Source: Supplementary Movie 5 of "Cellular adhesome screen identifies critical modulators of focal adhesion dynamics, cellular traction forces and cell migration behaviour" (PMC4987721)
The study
The authors use siRNA to knock down genes linked to cell adhesion and the cytoskeleton in human MCF7 breast cancer cells, and test how this affects focal adhesions, migration and the forces cells exert.

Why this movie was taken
It belongs to a set of live migration movies comparing mock-transfected cells with four knockdowns; this one is the TPM1 (tropomyosin 1) knockdown. The cells are MCF7-IGF1R, which overexpress the IGF1 receptor, on collagen-coated glass, serum-starved and stimulated with 100 ng/ml IGF1. One panel, differential interference contrast (DIC), 20x objective; no fluorescent marker is shown. The clock runs from 00:00 to 08:03, apparently h:min, about 7 min per frame. The methods instead give 10 to 14 min intervals, with 3 h before IGF1 and 7 h after, so whether the movie includes time before IGF1 is unclear. No scale bar; the stated camera pixel size is 0.64 µm, which would make the field about 410 µm wide if the movie was not rescaled.

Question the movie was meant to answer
How do TPM1-knockdown cells behave and move over several hours with IGF1 stimulation?

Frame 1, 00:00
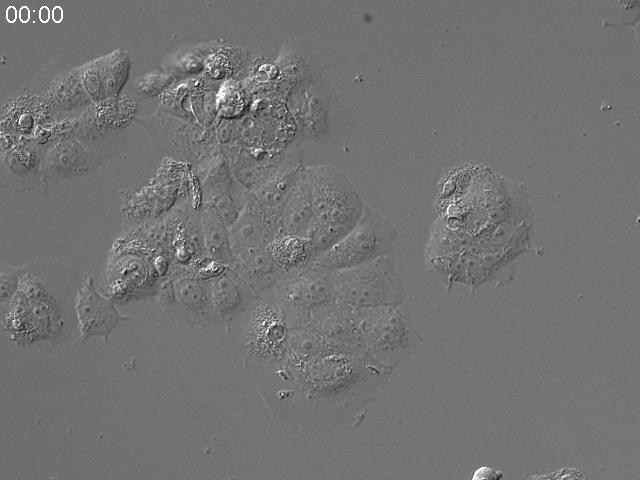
These MCF7 breast carcinoma cells are epithelial and tend to stay joined by E-cadherin junctions, so movement here depends on a balance between cell-cell cohesion, integrin grip on collagen and actin-driven protrusion. In other work, IGF1 receptor signalling through PI3K and MAPK promotes Rac-driven actin assembly at free edges. Tropomyosin 1 coats and stabilises actin filaments and tunes myosin II access, and in many cells it supports stress fibres and the adhesions they pull on. In one survey, ordinary MCF7 cells expressed TPM1 transcripts but scored negative for stress fibres (PMC4480939), so the baseline here may be low. Knocking TPM1 down asks whether cells with less of this stabilised actin still spread, hold together and move; one field without a control cannot show what is specific to the loss.

At the start, the cells are already attached and mostly gathered in islands. In the large central island they lie flat, with visible nuclei and nucleoli and faint borders between neighbours, and a very thin lamella spreads from its lower margin onto bare collagen. The separate cluster beside it and a small cell on the opposite side carry short spikes at their edges, either retraction fibres or filopodia. Other cells are thicker, granular, vacuolated or rounded, especially in the upper part of the island; they may be stressed, dying or piled on neighbours. A single frame cannot reveal movement, or whether IGF1 is already present.

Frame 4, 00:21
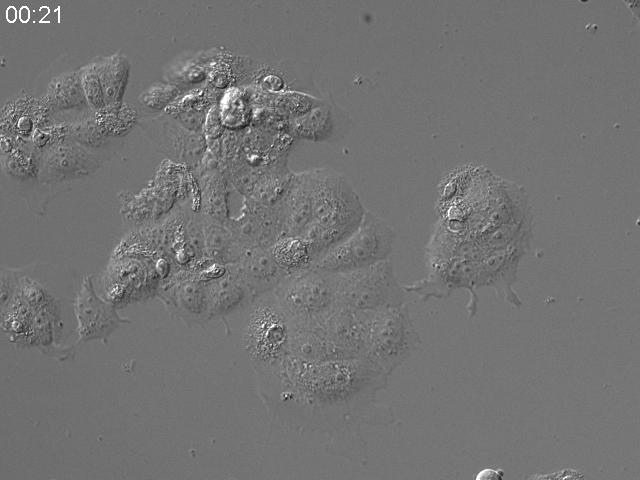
The cells are now remodelling on two fronts: new protrusion at free edges and contraction within the island. The separate cluster pushes several narrow arms from its lower margin well beyond its old outline, mostly after the first 7 minutes, some with flared tips and one reaching toward the main island. This outward growth argues that at least some of the spikes noted earlier were protrusions rather than retraction fibres. Actin assembly probably drives the arms, with the tips testing the collagen for integrin grip, but the timing alone cannot be tied to IGF1.

In the upper island, a flat cell at the outer edge draws in and thickens behind a taut, curved margin, and a notch deepens below it. A gap with a ruffled rim then opens among the central cells between 14 and 21 minutes, perhaps where tension beat cell-cell adhesion. These changes suggest that myosin contraction persists despite TPM1 knockdown, though reduced grip could also let edges recoil.

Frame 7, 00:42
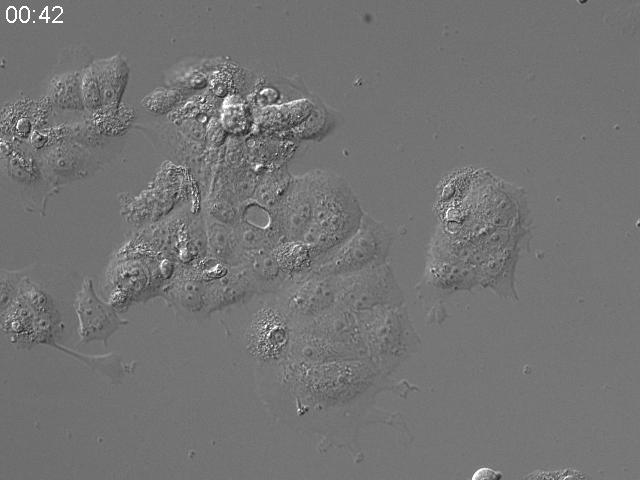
The cells now separate into protrusions that hold and protrusions that fail. The neighbouring cluster withdraws the lower arms it had just extended: most shorten or vanish between 28 and 35 minutes, leaving a spike at one corner and a faint thin sheet at the other. Their tips probably never built adhesions firm enough to resist rearward pull. In contrast, a cell in the lower-left group extends a process tens of micrometres onto bare collagen, and by 42 minutes it is a straight shaft with a fan-shaped tip, as expected if actin assembly pushes the fan while the shaft bears tension.

In the central sheet, the ragged gap becomes a smooth oval by 28 minutes, then rounds without clearly growing. This suggests tension balanced around its rim, perhaps by an actomyosin cable, although a fluid-filled space could look similar. In the upper island, the contracting cell becomes a thick ridge while a thin lamella spreads beyond it, so contraction and protrusion coexist despite TPM1 knockdown.

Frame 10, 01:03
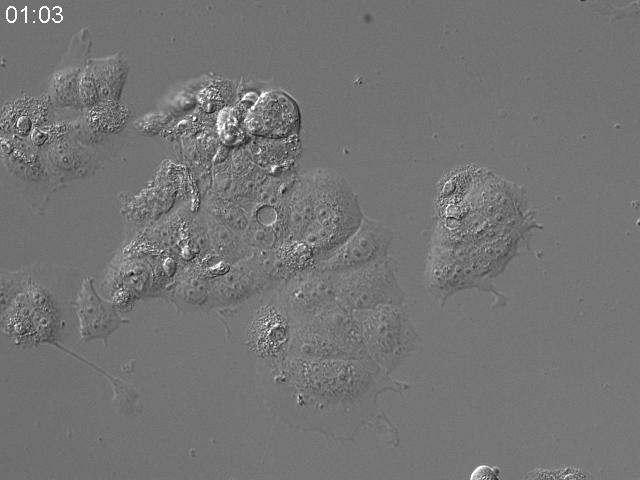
The contracting cell at the upper island's outer edge loses its hold on the collagen and rounds up. The lamella noted earlier collapses by 00:49, leaving an angular edge apparently pinned at a few corners. By 01:03 those corners have gone, and the cell is a smooth, thick dome drawn roughly 20 µm inward. Cortical myosin tension probably overcame the remaining integrin anchors, though stress could also cause this; no chromosomes are resolved to support mitotic rounding. Fine lines appear in the flat cells below, perhaps folds or tension lines from the pull.

Elsewhere, protrusion continues. The upper-left group sends a thin new lamella outward, while the lower-left cell's process lengthens and its shaft narrows behind a persistent fan, its body barely moving. The separate cluster retracts its inner-corner sheet, then extends a flared arm from the opposite lower corner and spikes along its outer side: exploration without clear net migration. The central gap becomes nearly circular without widening, consistent with balanced rim tension or a fluid-filled space.

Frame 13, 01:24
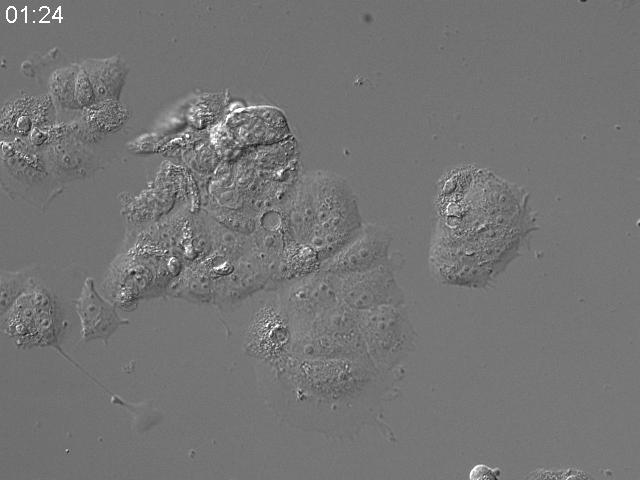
The upper island keeps compacting, but the domed cell does not finish rounding up. It settles into a lower cap drawn about 10 µm further inward, with a taut border against the neighbour below, which argues against mitotic rounding. Rounded contours and a sharper lens-shaped cell appear in the sheet beneath, where cells are probably being squeezed together or sliding over one another. The central opening shifts a few micrometres but stays round, so it moves with the sheet without tearing wider.

Many edge protrusions fail together. The separate cluster withdraws its new lower arm by 01:17 and shortens its outer spikes, while the upper-left group loses its outward lamella, leaving ruffled remnants nearby. The lower-left cell is the exception: its fan advances while a thick knob forms behind it and the shaft stays taut. The fan seems to grip the collagen, yet its pull still does not move the cell body, perhaps because that body remains more firmly anchored.

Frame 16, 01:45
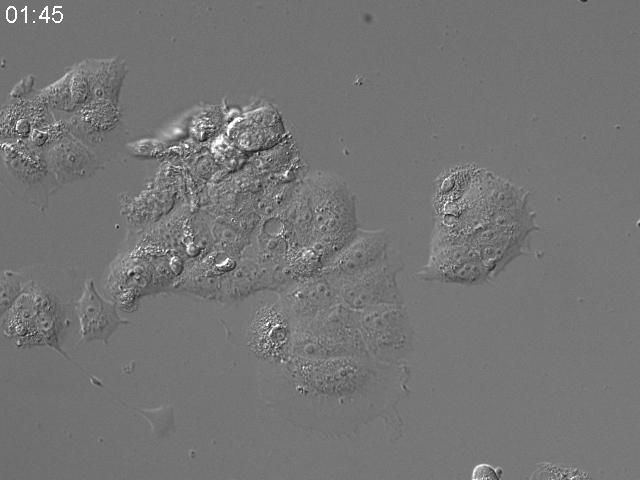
The domed cell in the upper island keeps compacting into a sharply bounded oval, but a thin, spiky fringe now crosses its formerly smooth outer border. By 01:38 protrusion has therefore restarted there, either from that cell or from a neighbour beneath it. Below it, the rounded contours noted earlier soften and flatten, so that crowding was probably transient, with those cells respreading or sliding apart.

In the lower-left cell, the knob travels along the shaft toward the cell body, roughly 15–20 µm and fastest after 01:38. It is probably a mobile packet of cytoplasm and membrane drawn rearward, by contraction or transport. The fan edges outward and changes from rounded to triangular with concave sides, as expected if a few gripping corners hold against tension; the body still does not follow.

Protrusion also resumes elsewhere: the separate cluster extends a new arm toward the main island at 01:38 and keeps it at 01:45, while an upper-left cell spreads toward its granular neighbour behind a straight, taut-looking edge.

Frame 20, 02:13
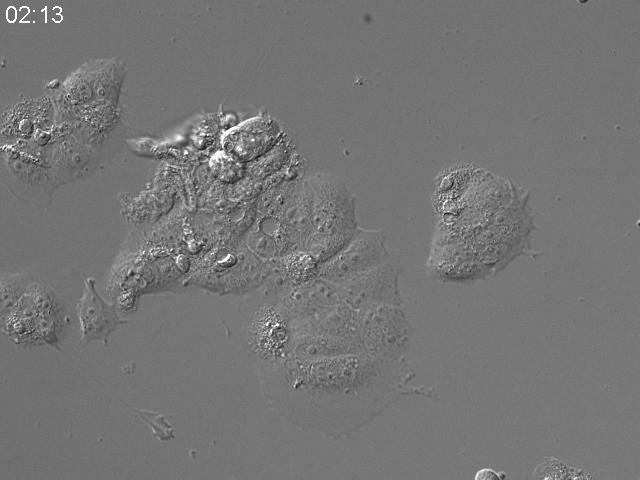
The lower-left cell drains its leading process to a thread without fully breaking it. By 01:59 the knob has travelled back into a short stump on the cell, and by 02:06 that stump is largely absorbed, leaving the fan apparently stranded on the collagen. Yet a fine straight thread still spans the roughly 60 µm between cell and fan at 02:06 and 02:13, so membrane continuity probably survives after most of the cytoplasm has gone. Both ends hold, which fits a strongly anchored body. The fan then shrinks into a ridged wedge pointing back along the thread, as expected if its grip weakens under tension; local actomyosin contraction or membrane recoil could contribute.

In the upper island, the domed cell sends out a knob-tipped protrusion at 01:52 and loses it by 01:59, then becomes a smoother, tilted oval. Its granular neighbour rounds up beside it, probably as contacts weaken; stress or death remains possible. A second round space appears in the sheet by 01:59 and shrinks by 02:13, making fluid-filled vacuoles more likely than a torn junction for the first opening too.

The upper-left cells close the bare gap between them by 01:59, so spreading there joins neighbours. The main island's lower lamella pulls back at one corner while sending out a thin branched arm, and the separate cluster withdraws its inward arm.

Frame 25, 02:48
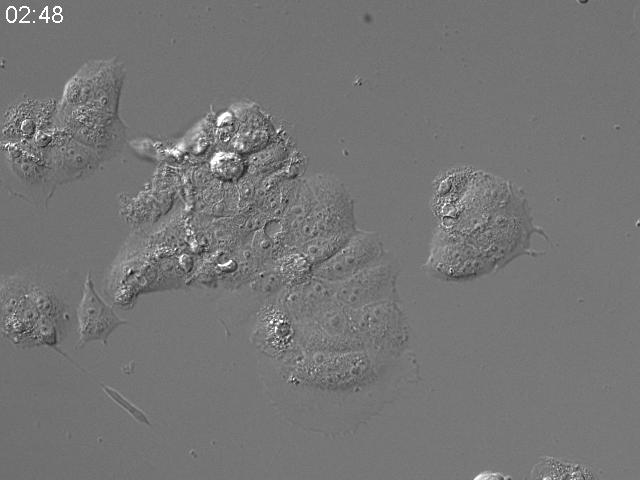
The domed cell in the upper island regains its grip and flattens, so its contraction was reversible rather than the start of division or death. It sends a pointed protrusion outward by 02:27, then spreads behind a straight, taut edge at 02:41 and a rounded thin lamella at 02:48. Meanwhile its granular neighbour becomes a sharply bounded ball without leaving the island; stress, death and early mitosis remain possible. The round space in the sheet persists.

The outlying tip of the lower-left cell straightens into a narrow spindle pointing at the cell. The thread between them stays visible throughout, becoming clearest at 02:41 and 02:48, while the gap it crosses shortens from about 60 to 35 µm. This alignment and shortening suggest that the thread carries tension and that the tip is being drawn in, or that cytoplasm is refilling the process from both ends.

Protrusion elsewhere stays exploratory: an upper-left cell extends a thin corner toward the main island, the main island loses its branched arm, and the separate cluster grows a forked one.

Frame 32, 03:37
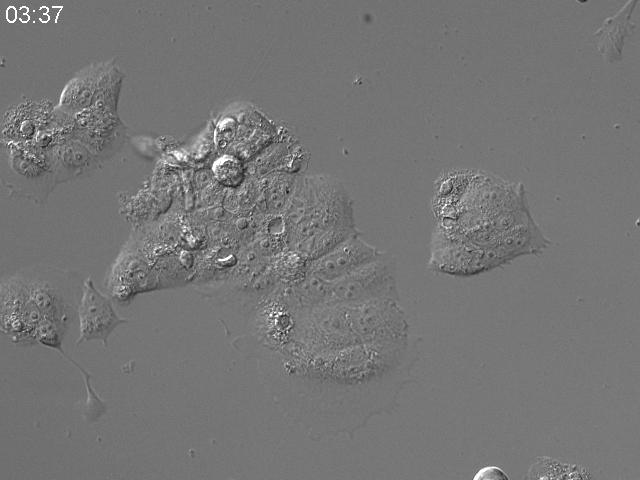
The lower-left cell reclaims its outlying tip along the thread. The thread is at its faintest at 02:55, and the remnant buckles and shortens by 03:02. By 03:09 a stub from the cell meets the thread, by 03:16 a distinct shaft joins the remnant and a fan opens at its inner end, and by 03:23 a small fan replaces the spindle. The shaft then swings and straightens, leaving the process roughly 30 µm shorter than at 02:48. Because the line persists through the approach, a surviving tether is the best reading; renewed cytoplasmic supply probably lets the tip respread. The cell body still barely moves.

The respread cell in the upper island draws its outer edge to a taut point until 03:16, then replaces it with a rounded lamella by 03:37. Its balled neighbour remains granular without dividing, leaving its fate unresolved, while ring-shaped contours appear in the sheet beneath it from 03:02, perhaps vacuoles or squeezed cell borders.

The separate cluster converts its forked arm into a broad corner with a concave edge, suggesting spreading between anchors. A flared protrusion also enters beyond that cluster, from a cell mostly out of view.

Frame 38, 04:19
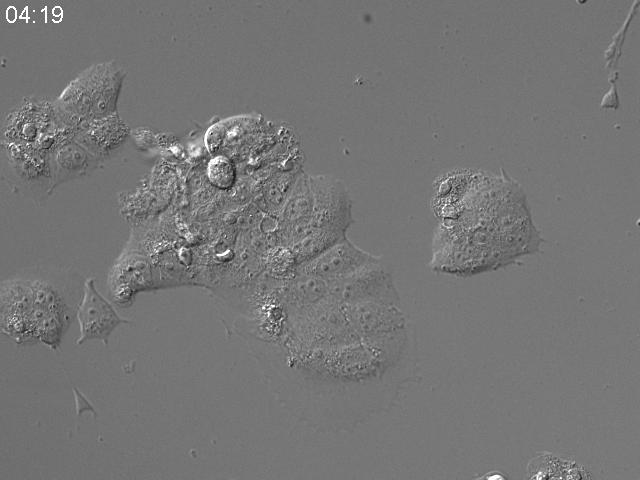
The lower-left cell empties its recovered process again, so the 03:37 reclaiming was only temporary. Its shaft thickens from 03:51, becomes a swollen spindle at 04:05, then draws back to a stump by 04:12 and is absorbed by 04:19. The cell probably pulled cytoplasm back by contraction, leaving an arrowhead-shaped tip gripping the collagen. A faint line still crosses the roughly 25 µm gap at 04:12 and 04:19, so a thin tether probably persists.

The cell entering beyond the separate cluster does something similar in reverse: its broad fan narrows while the tip advances about 30 µm on a beaded shaft. The beads resemble the lower-left cell's earlier knob, perhaps cytoplasm collecting as the shaft thins under tension.

In the upper island, the respread cell withdraws its lamella behind a smooth, arched border, and its balled neighbour becomes oval without dividing. The round space shifts and gains corners aligned with fine lines, weakening my vacuole reading and suggesting pull from surrounding borders. A granular cell of the upper-left group comes up against the main island's outlying tip by 04:19, so two groups now meet. The separate cluster fills its concave edge but barely travels.

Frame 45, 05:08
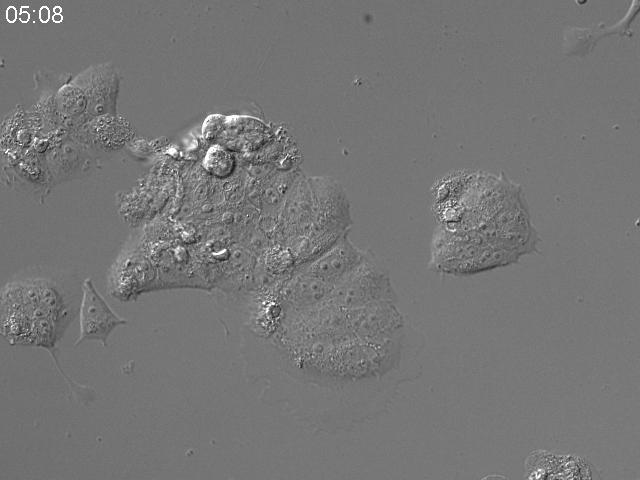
The lower-left cell repeats its cycle of emptying and refilling its process. A stub re-emerges by 04:26 while the outlying tip contracts to a spindle, and a fine thread joins the two at 04:33. By 04:40 the spindle has shifted toward the cell, leaving a small fragment farther out; by 04:47 the spindle meets the cell. By 04:54 a continuous shaft ends in a small fan, which then advances. The thread favours a surviving tether that draws the remnant in, although it is not resolved at every step and a retained adhesive track could also guide regrowth.

The cell entering beyond the separate cluster redirects its arm. Its tip broadens, forks and branches by 04:54, then one side becomes a thin fan on a bent shaft while the old downward tip disappears, probably as newer adhesions outcompete older ones.

In the upper island, the respread cell contracts again into a thick, two-lobed body, leaving fine fibres outside its edge. Its balled neighbour remains undivided. The angular space in the sheet is no longer distinct by 05:08, so it probably closed or drained. The upper-left group sends out a new thin lamella, while the separate cluster stays put.

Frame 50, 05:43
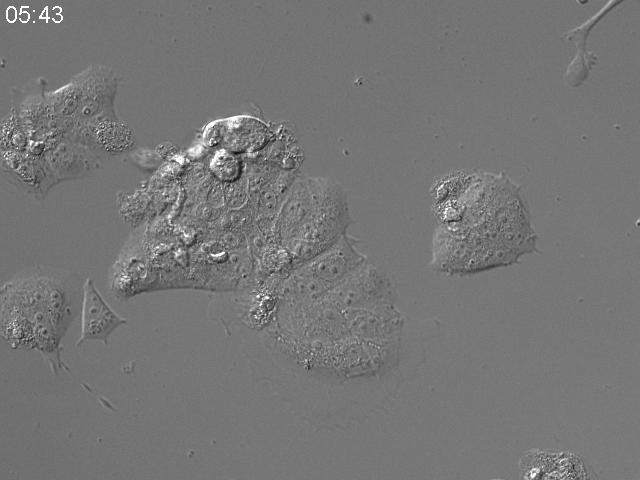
The lower-left cell empties its process a third time, and this time the process beads into separate swellings. Its shaft thickens by 05:15 and gathers into a knob while a small fan holds beyond it. By 05:36 the strand narrows between the swellings, with only a hint of a line left there, and by 05:43 two spindle-shaped remnants lie along the old track while short spikes sprout from the cell's edge. Cytoplasm probably beads up as the tube thins under tension; threads at or below visible contrast could still link the pieces.

The cell beyond the separate cluster redirects again. Its fan becomes broad and ragged at 05:29, then one side grows roughly 25 µm into a club-ended arm heading back toward its earlier direction, leaving a short side branch. Its leading edge is therefore unstable rather than committed to one course.

In the upper island, the two-lobed body smooths into one oval and its balled neighbour becomes lumpier, still undivided. Curved contours sharpen in the sheet below from 05:29, and a nearby border ridge thickens, suggesting renewed crowding or overlap. The separate cluster barely moves.

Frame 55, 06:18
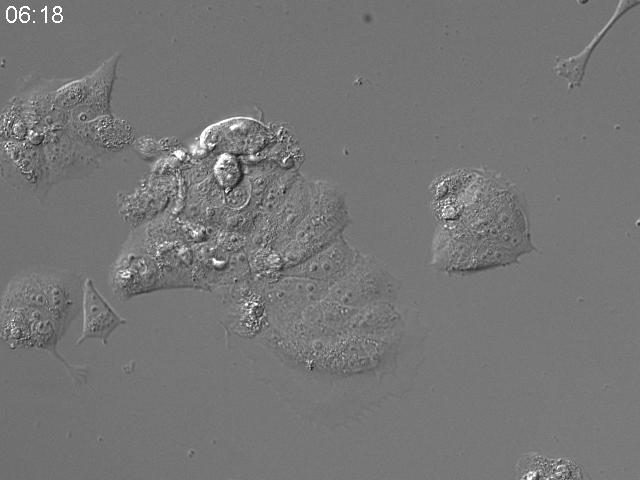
The lower-left cell restores its process for a third time, so last interval's fragmentation was not final. A continuous shaft ends in a spindle by 05:57; the tip then opens into a small fan by 06:11 and sits closer to the body at 06:18. The quick recovery along the same track favours a surviving tether, now probably pulling the remnants in, though regrowth and fusion remain possible.

The upper-left group turns its broad lamella into a horn, mostly after 06:04, advancing roughly 10 µm. Its concave sides suggest a gripping tip with tension along the flanks. The cell beyond the separate cluster drops its forked club and settles into one triangular fan on a straighter shaft, so protrusion is briefly focused.

In the upper island, the balled neighbour tapers to a small knob meeting a sharply curved contour in the sheet below. Local adhesion or squeezing could cause this; it still has not divided. The oval cell stays compact, and the separate cluster barely travels.

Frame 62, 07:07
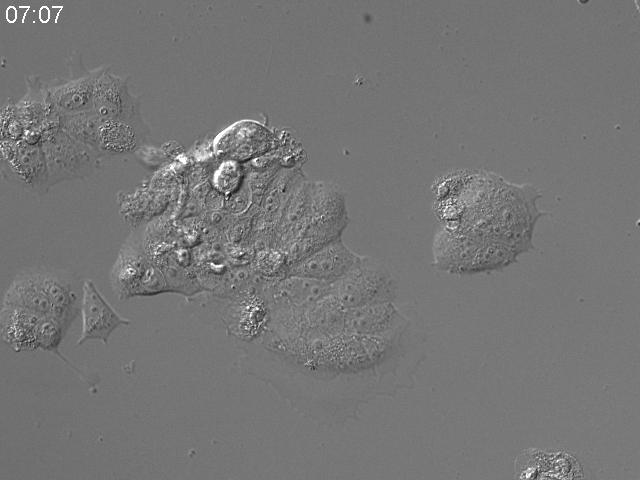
Two focused protrusions now fail, while the upper-left group trades its horn for broad spreading. That group keeps the horn until about 06:53, then pulls it in by 07:00, leaving spikes at its outer margin and opening a thin, scalloped lamella toward the main island by 07:07. The horn's anchors probably released, freeing the edge to spread on several fronts.

The lower-left cell's fan widens, then its shaft stretches and thins from 06:46, reaching nearly 50 µm at 06:53. By 07:07 it is a fine thread ending in a small fragment, and its tip has drawn back by about 10 µm, so cytoplasm drains while a membrane link persists. The cell beyond the separate cluster fails abruptly: between 06:32 and 06:39 its tip springs back about 35 µm, leaving almost nothing in view. Such speed suggests the fan's anchors gave way under stored tension.

The separate cluster sprouts spikes and small flared arms along its outer edge, but hardly travels. In the upper island, the oval cell shortens by 5–10 µm, mostly after 06:46, probably by further contraction. Its balled neighbour becomes rounder, keeps its basal knob and has not divided.

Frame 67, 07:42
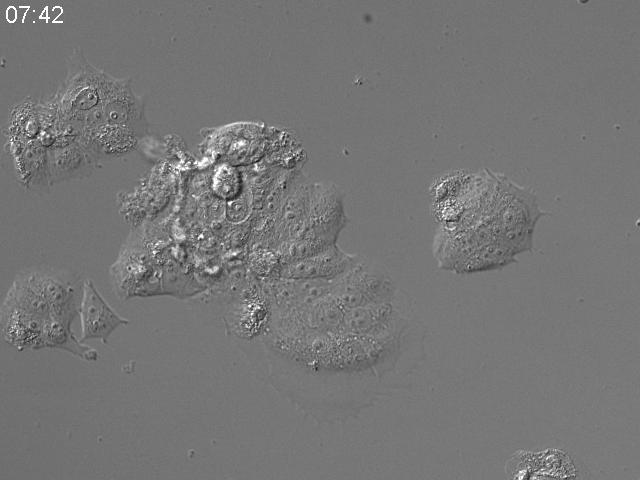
The contracted cell in the upper island relaxes again, its second clear recovery. Its steep, smooth rim softens from about 07:28, and by 07:42 the cell is flatter, broader and irregular, with a thin fringe spreading outward. Cortical myosin tension has probably dropped enough for actin growth and new adhesions to win; how far TPM1 was depleted in this cell is unknown. Its balled neighbour loses the basal knob and becomes rougher and less sharply rimmed, still undivided, while the contour below it tightens into a U around a nucleus, perhaps a neighbour's border being squeezed.

The lower-left cell reels in its thread: the fragment at the end moves from about 35 to 20 µm from the cell by 07:21, with a faint line still joining them. By 07:28 a broader, shorter process leaves in a more sideways direction, then shrinks to a club by 07:42. This regrowth off the old track shows that the cell does not always need a tether or track to guide it.

The upper-left group draws its outer side inward several micrometres while keeping spikes along its upper edge. The separate cluster loses most of its small arms, leaving one taut corner.

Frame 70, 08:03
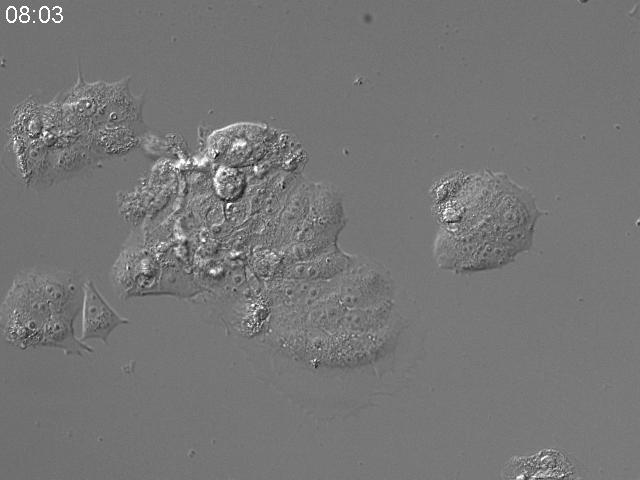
The contracted cell in the upper island tightens again, so the relaxation reported at 07:42 was brief. It draws its inner flank in by several micrometres, mostly by 07:49, and its rim becomes smooth and steep while short upright fibres remain outside. Cortical tension has probably beaten the new adhesions along that flank. Its balled neighbour becomes rounder and shows distinct inclusions, but still has not divided. The U-shaped border below fades on one side, suggesting the squeezing eases.

The upper-left group pulls its outer margin inward, fastest after 07:49. By 08:03 the margin forms concave arcs between long spikes, consistent with tension between the last gripping points; these spikes are probably retraction fibres. The lower-left cell's club collapses, partly re-extends at 07:56, then shrinks to short spikes. The separate cluster stays put.

Over eight hours these TPM1-knockdown cells keep protruding, contracting and holding together, yet most gain little ground. This field alone cannot show whether that is due to TPM1 loss.

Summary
These MCF7 cells balance actin-driven protrusion, integrin grip, contraction and cell-cell cohesion, and most gain little ground over eight hours. The island's upper end compacts most, its outer edge ending roughly 45 µm inward: its outer cell collapses by 01:03, respreads by 02:48, contracts again by 05:08, relaxes briefly at 07:42 and tightens by 08:03. Myosin tension and new adhesions probably alternate in winning there. The lower-left cell extends a long, fan-tipped process by 00:42, drains it to a fine thread by 02:06 and repeatedly refills it, at 03:37, 05:08 and 06:18. It thins to a thread again by 07:07, reels that in, regrows off the old track at 07:28, and ends as short spikes; its cell body stays nearly in place. The separate cluster makes and withdraws arms while its centre shifts only about 6 µm. The upper-left group closes an internal gap by 01:59, meets the main island by 04:19, forms a horn by 06:18, loses it by 07:00, then pulls its outer margin inward. The flat central sheet stays joined apart from round spaces of uncertain nature.

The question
The movie answers this partly. TPM1-knockdown cells remain attached, cohesive and active: they protrude (00:42, 01:24), contract (01:03, 05:08) and respread (02:48, 07:42). Activity seldom becomes travel. In the study's mock movie, many flat cells become elongated within about 35 minutes of the clock start and then travel. The cell-covered areas at 00:00 and 08:03 correlate at about 0.7 here, against about 0.2 in the mock movie and 0.1–0.4 in the other three knockdowns, so this field is the least motile of the five. That fits reduced migration after TPM1 loss but does not prove it: each condition is one field, this one is sparser and holds more compact islands, and knockdown efficiency in these cells is not shown. Nor can behaviour be tied to IGF1, because stimulation is not marked. DIC shows neither adhesions nor forces.

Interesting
First, the lower-left process drains and refills along one track (01:59–03:37, 03:51–05:08, 05:43–06:18). A thread remains visible throughout the first cycle and at several later steps, so a membrane tether probably preserves the path; confidence is fairly high for the first cycle, moderate for the others. A similar stranded spindle appears in the mock movie, so leaving one is not specific to TPM1 loss. Membrane-labelled confocal imaging with tether cutting would test this.

Second, the upper-island cell switches between a contracted dome and a spread sheet over hours. Rho-myosin activity may alternate with Rac-driven spreading. The switching is clear, but its cause is a guess. A RhoA biosensor, ROCK inhibition and matched mock islands would test mechanism and TPM1 dependence.

Third, its balled neighbour persists from 02:48 to 08:03 without dividing, above a U-shaped border at 07:42. It was already thick and granular at 00:00, which favours stress or slow dying over mitotic arrest; squeezing is possible too, and so is attempted entosis, cell invasion into a neighbour, known in MCF7 from other work (PMC9402552). Confidence in entosis is low. Confocal imaging of membranes, chromatin and death markers would separate these.

